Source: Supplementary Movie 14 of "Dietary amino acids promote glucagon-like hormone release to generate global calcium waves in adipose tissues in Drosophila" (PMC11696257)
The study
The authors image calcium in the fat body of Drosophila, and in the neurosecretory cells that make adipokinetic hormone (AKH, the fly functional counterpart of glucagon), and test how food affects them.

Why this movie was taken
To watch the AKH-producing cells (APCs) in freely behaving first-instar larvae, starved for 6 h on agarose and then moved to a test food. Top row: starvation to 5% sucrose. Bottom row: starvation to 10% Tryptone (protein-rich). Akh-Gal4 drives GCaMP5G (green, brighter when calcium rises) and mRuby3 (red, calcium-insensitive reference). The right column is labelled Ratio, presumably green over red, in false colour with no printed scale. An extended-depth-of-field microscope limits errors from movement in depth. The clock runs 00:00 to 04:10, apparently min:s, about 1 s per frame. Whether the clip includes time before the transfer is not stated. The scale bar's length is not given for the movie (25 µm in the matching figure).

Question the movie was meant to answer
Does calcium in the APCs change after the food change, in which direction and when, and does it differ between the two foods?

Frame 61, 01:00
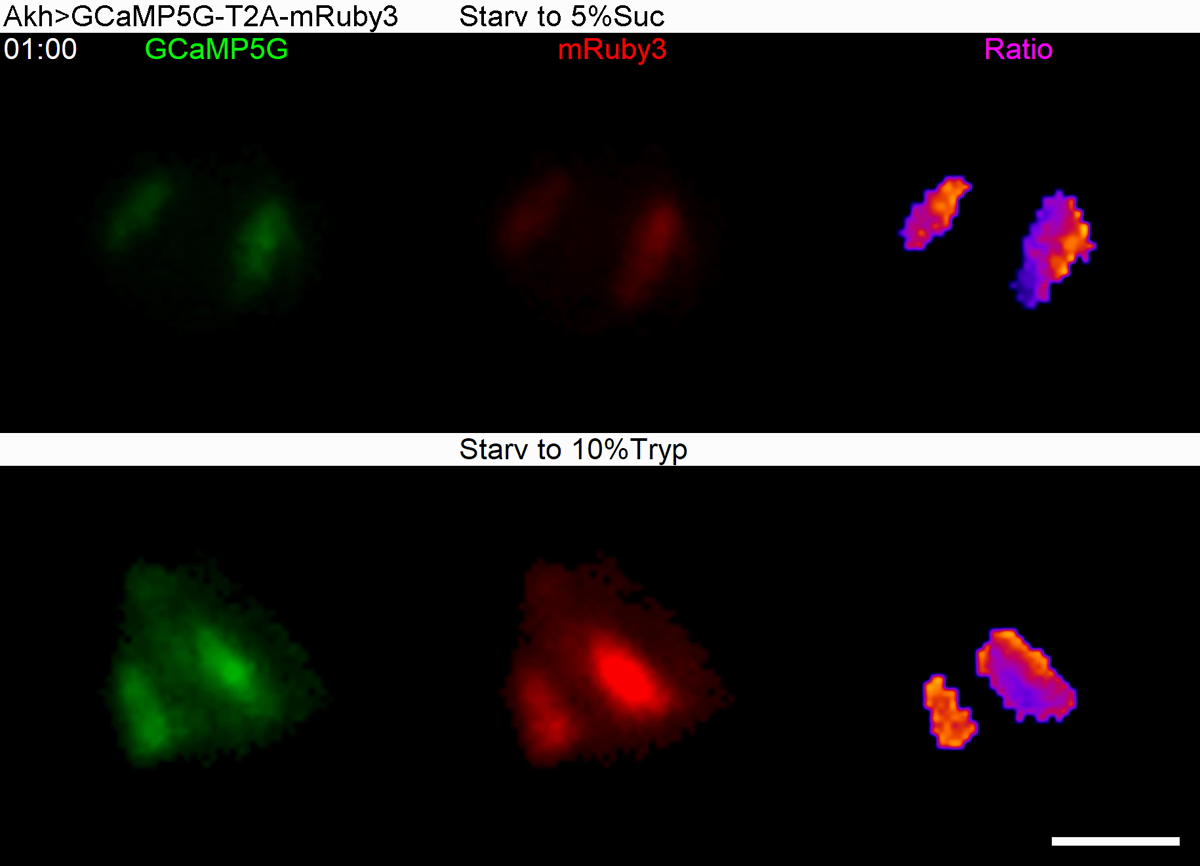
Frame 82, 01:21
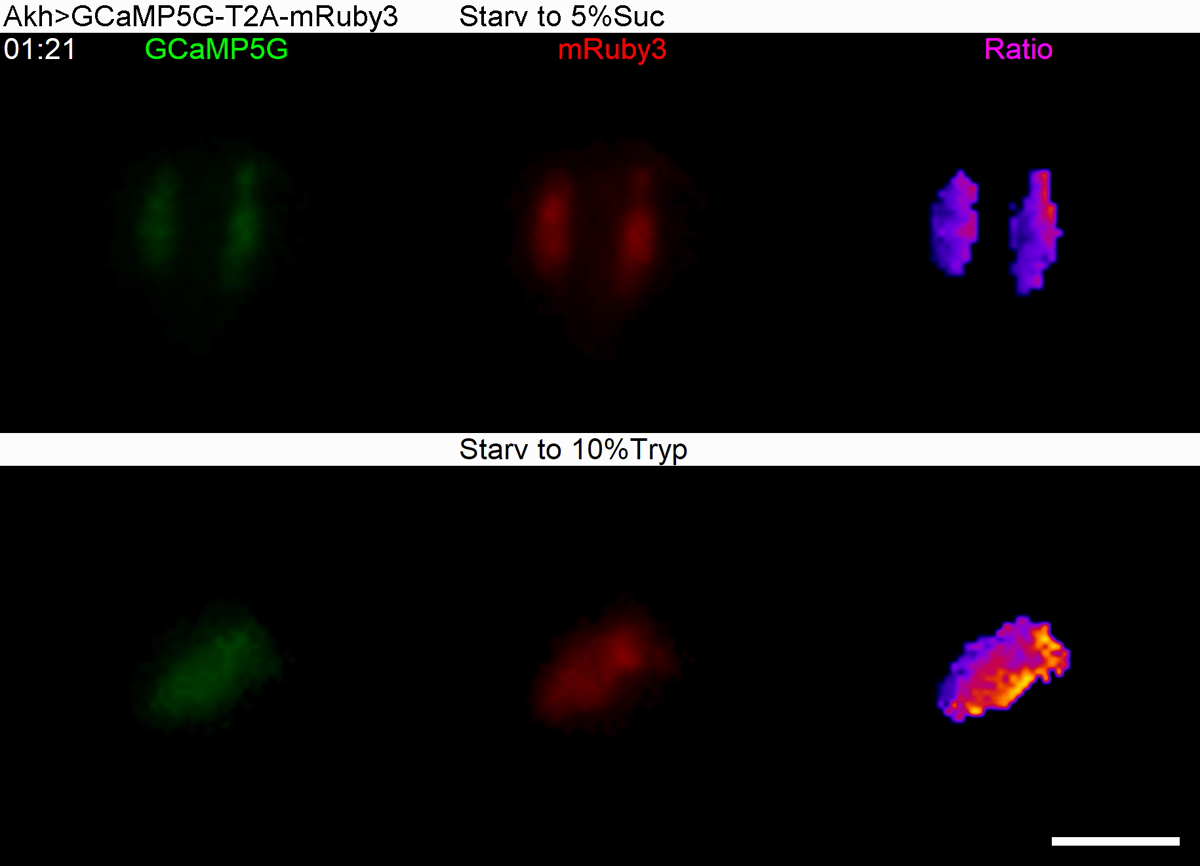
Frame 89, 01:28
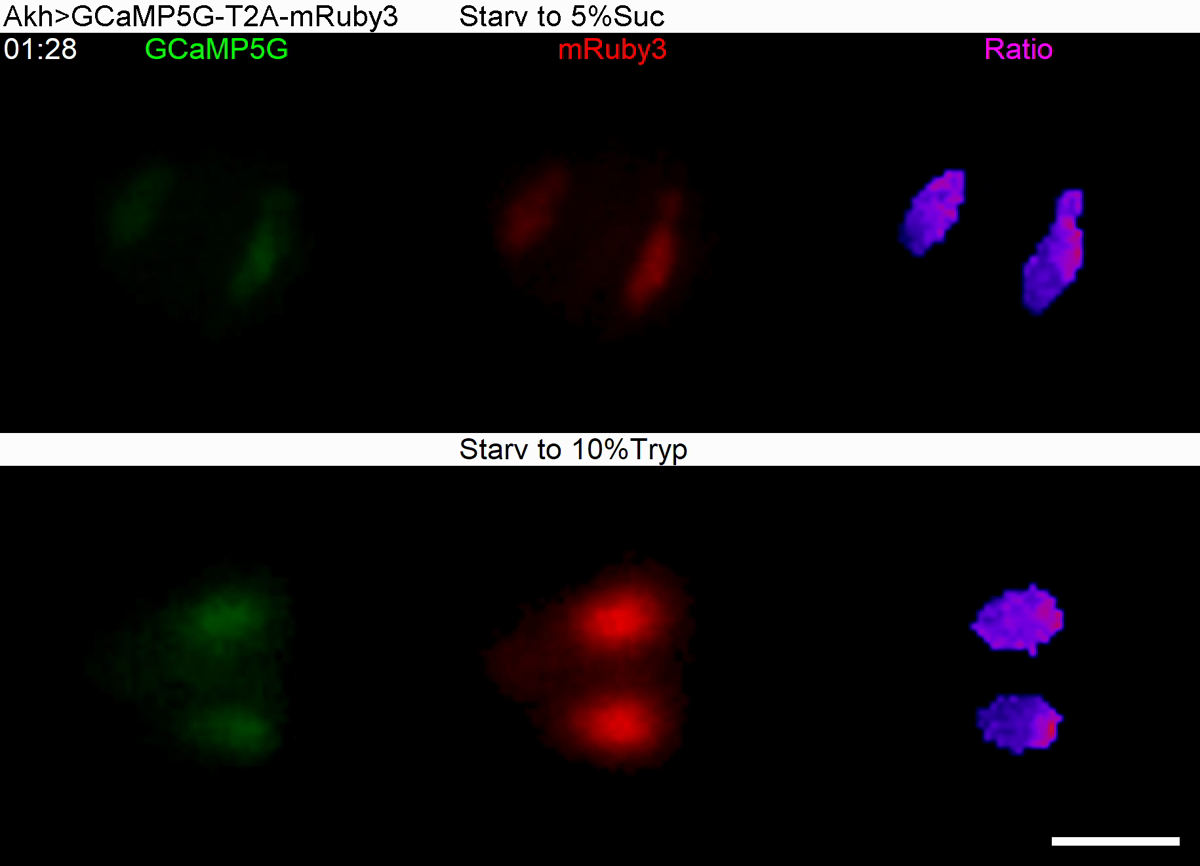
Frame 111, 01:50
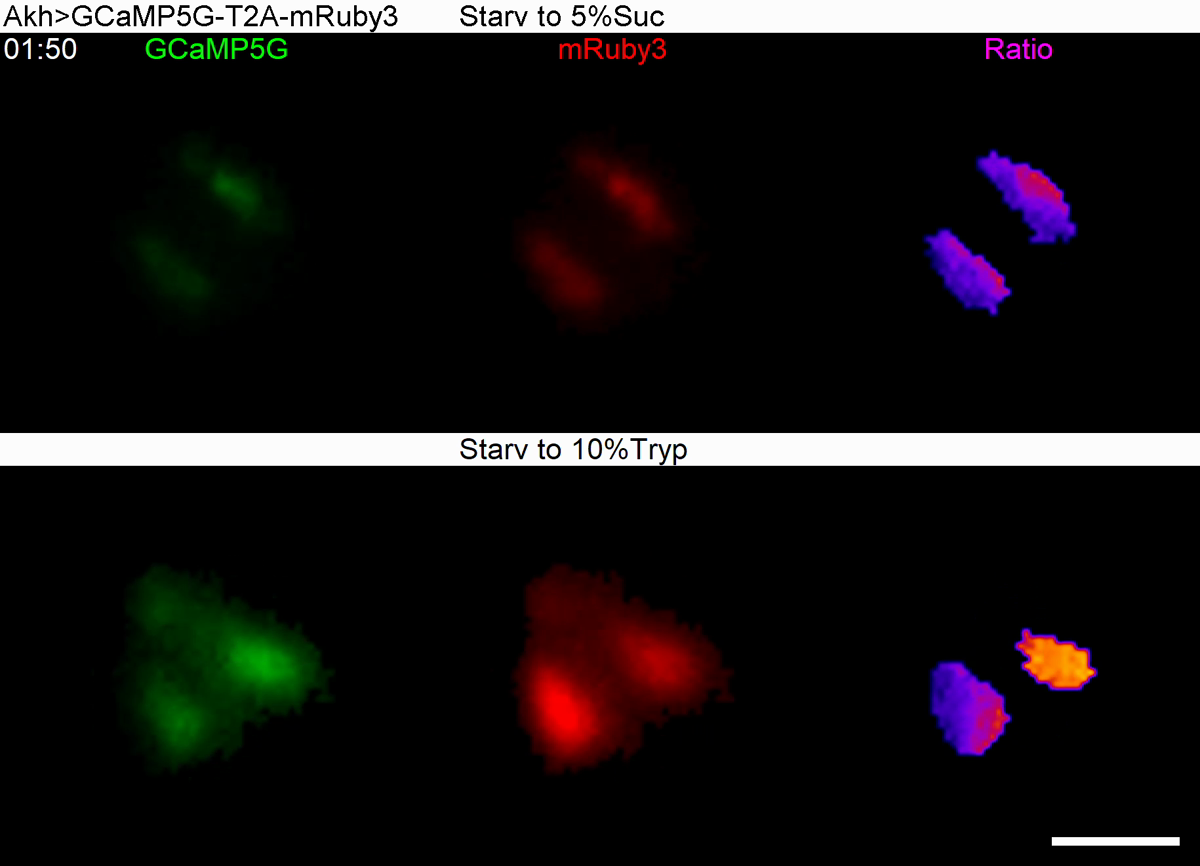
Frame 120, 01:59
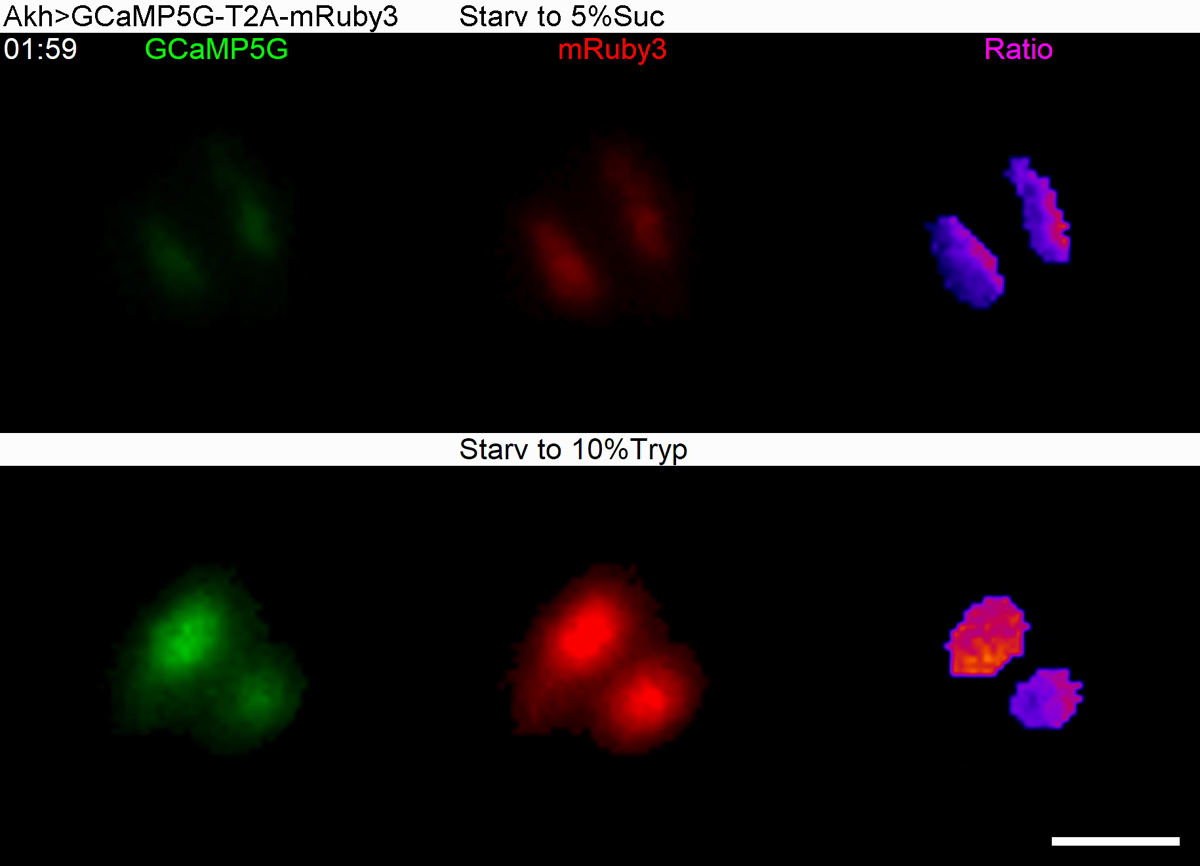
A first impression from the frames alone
Sucrose suppression comes in two steps separated by a partial rebound. Seen: GCaMP5G falls steeply at about 60-74 s, recovers slightly from 79 s to a low plateau, then roughly halves again at about 146-151 s with mRuby3 clear. Established in dissected glands: high sugar lowers AKH-cell calcium. Inference: a single rise in haemolymph sugar acting on one channel type would more simply give one smooth fall. Two steps could be an early sensory or neural signal (taste, pharyngeal or gut) followed by direct sensing of absorbed sugar, or two feeding bouts. The rebound between them is what makes two inputs attractive. Spontaneous fluctuation on a slow trend is not excluded.

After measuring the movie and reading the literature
Sugar quiets AKH cells, perhaps in steps
In the one larva filmed on sugar, calcium in the cells that make the fly's glucagon-like hormone fell about four- to five-fold in two and a half minutes, with a dip and partial recovery near 75 s and a last drop near 148 s, and one larva cannot tell real steps from noise on a single gradual fall.

No experiment in this movie or paper tests why the fall would have steps, and only one sucrose larva is shown. Feeding is not visible, and neither is the moment of sugar contact.

AKH cells make the fly's glucagon counterpart and are expected to quieten on sugar. The first reader saw two steps with a rebound, and suggested an early sensory signal followed by direct sensing of absorbed sugar.

The sequence is in the pixels, in one of one larva and both its lobes. The green-to-red ratio falls from about 0.73 to 0.16-0.18, dipping to 0.30 at 71-78 s, returning to 0.41 at 79-89 s, and dropping from 0.27 to 0.18 near 148 s. The larva barely turns during the rebound. The late drop coincides with a turn worth about 20%, but survives at matched heading. mRuby3 is flat after 30 s, so bleaching is not the main cause.

There is no plateau between the steps: the ratio declines as fast after the rebound as it did before the first step. Under one smooth fall with this larva's noise, a largest drop this big appears in about 41% of simulations and a second in 28%; rebound and second drop together in 4%. I checked what that test can see. It detects the real tryptone response and most large planted steps, but catches steps of about the observed size only 25-44% of the time. The 4% figure is also not what it seems: smooth traces reach it 14% of the time, against 61-62% with planted steps. That is modest, post hoc support for steps, and I lowered my confidence in a single fall from 70% to 58%. Against steps, the tryptone larva and this larva's late baseline contain dips and recoveries as large, and linear-ratio fits do not favour a second step.

The paper's text reports only a decrease. Its ten-larva mean, Fig. 7C, plots a fall, partial rebound and second fall at about 17 and 190 s (by eye), without comment; those times differ from the movie's. Swings nearly as large occur on unchanged starvation food. A second averaged set, Supplementary Fig. 11E, looks like one fall. Figs 6 and 8 show other experiments, and Movie 13 is no replicate.

Direct sugar sensing, gut NPF and allatostatin inputs to these cells are known. So two inputs are possible, but two falls would not prove them: intermittent feeding would look the same. The single-larva traces behind Fig. 7C are the cheapest test of whether steps exist at all.

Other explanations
1) Two real falls from intermittent feeding or intake. About 20%. For: heading-matched second drop, 2 of 2 lobes, a check. Against: no feeding readout; timing of sugar contact unknown.
2) Two inputs, early sensory or neural, then direct sensing. About 10%. For: gut and neural inputs to APCs are known; Fig. 7C drops within about 17 s of trace start. Against: no perturbation; movie times (75, 148 s) do not match Fig. 7C (about 17, 190 s); Supp. Fig. 11E shows no clear rebound; smooth noise also fits.
3) Mainly measurement error: heading, black level. About 12%. For: 20% heading effect, turn at 146-149 s, offset sensitivity. Against: rebound at constant heading; matched-heading drop remains.
4) Bleaching: rejected as main cause; mRuby3 is flat after 30 s. Green rises in the tryptone larva, but whether illumination was the same is not stated.

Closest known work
Nearest, PMC11696257 (source, opened): same experiment and direction, two-fall mean plotted but undiscussed. What is left as new is only whether single larvae really step, which is unproven.
PMC8733639 (review, opened): dissected glands, high sugar lowers calcium with K-ATP involvement; no in vivo time course in passages read.
PMC9684077 (opened): sugar-induced gut NPF restrains APCs in adults, over hours; a candidate second input, not seconds-scale.
PMC4485031 (opened): AstA receptor on larval APCs; no APC calcium trace in passages read.
PMC6370946 (not opened, abstract): gut Bursicon relay restricts AKH in adults.
Searches found no report of two-step APC suppression; limited to open PMC titles and abstracts.

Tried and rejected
- Bleaching or focus loss: mRuby3 flat after 30 s. Duplicates: none. Saturation: none in 3 frames.
- Heading as sole cause: rejected for rebound and second drop, though it inflates the latter.
- Mask choice: each lobe and the whole panel give the same sequence.
- First Monte Carlo (AR(1) on an exponential): P = 0.31 largest drop, 0.55 rise; replaced by logistic plus block resampling.
- Joint P = 0.04 as proof of steps: rejected, since smooth traces reach it 14% of the time.
- P = 0.28 as proof of no step: rejected, since the test misses 56-75% of steps of about this size.
- Aligning with Fig. 7C: timings differ. Movie 13 as replicate: wrong tissue and transfer.

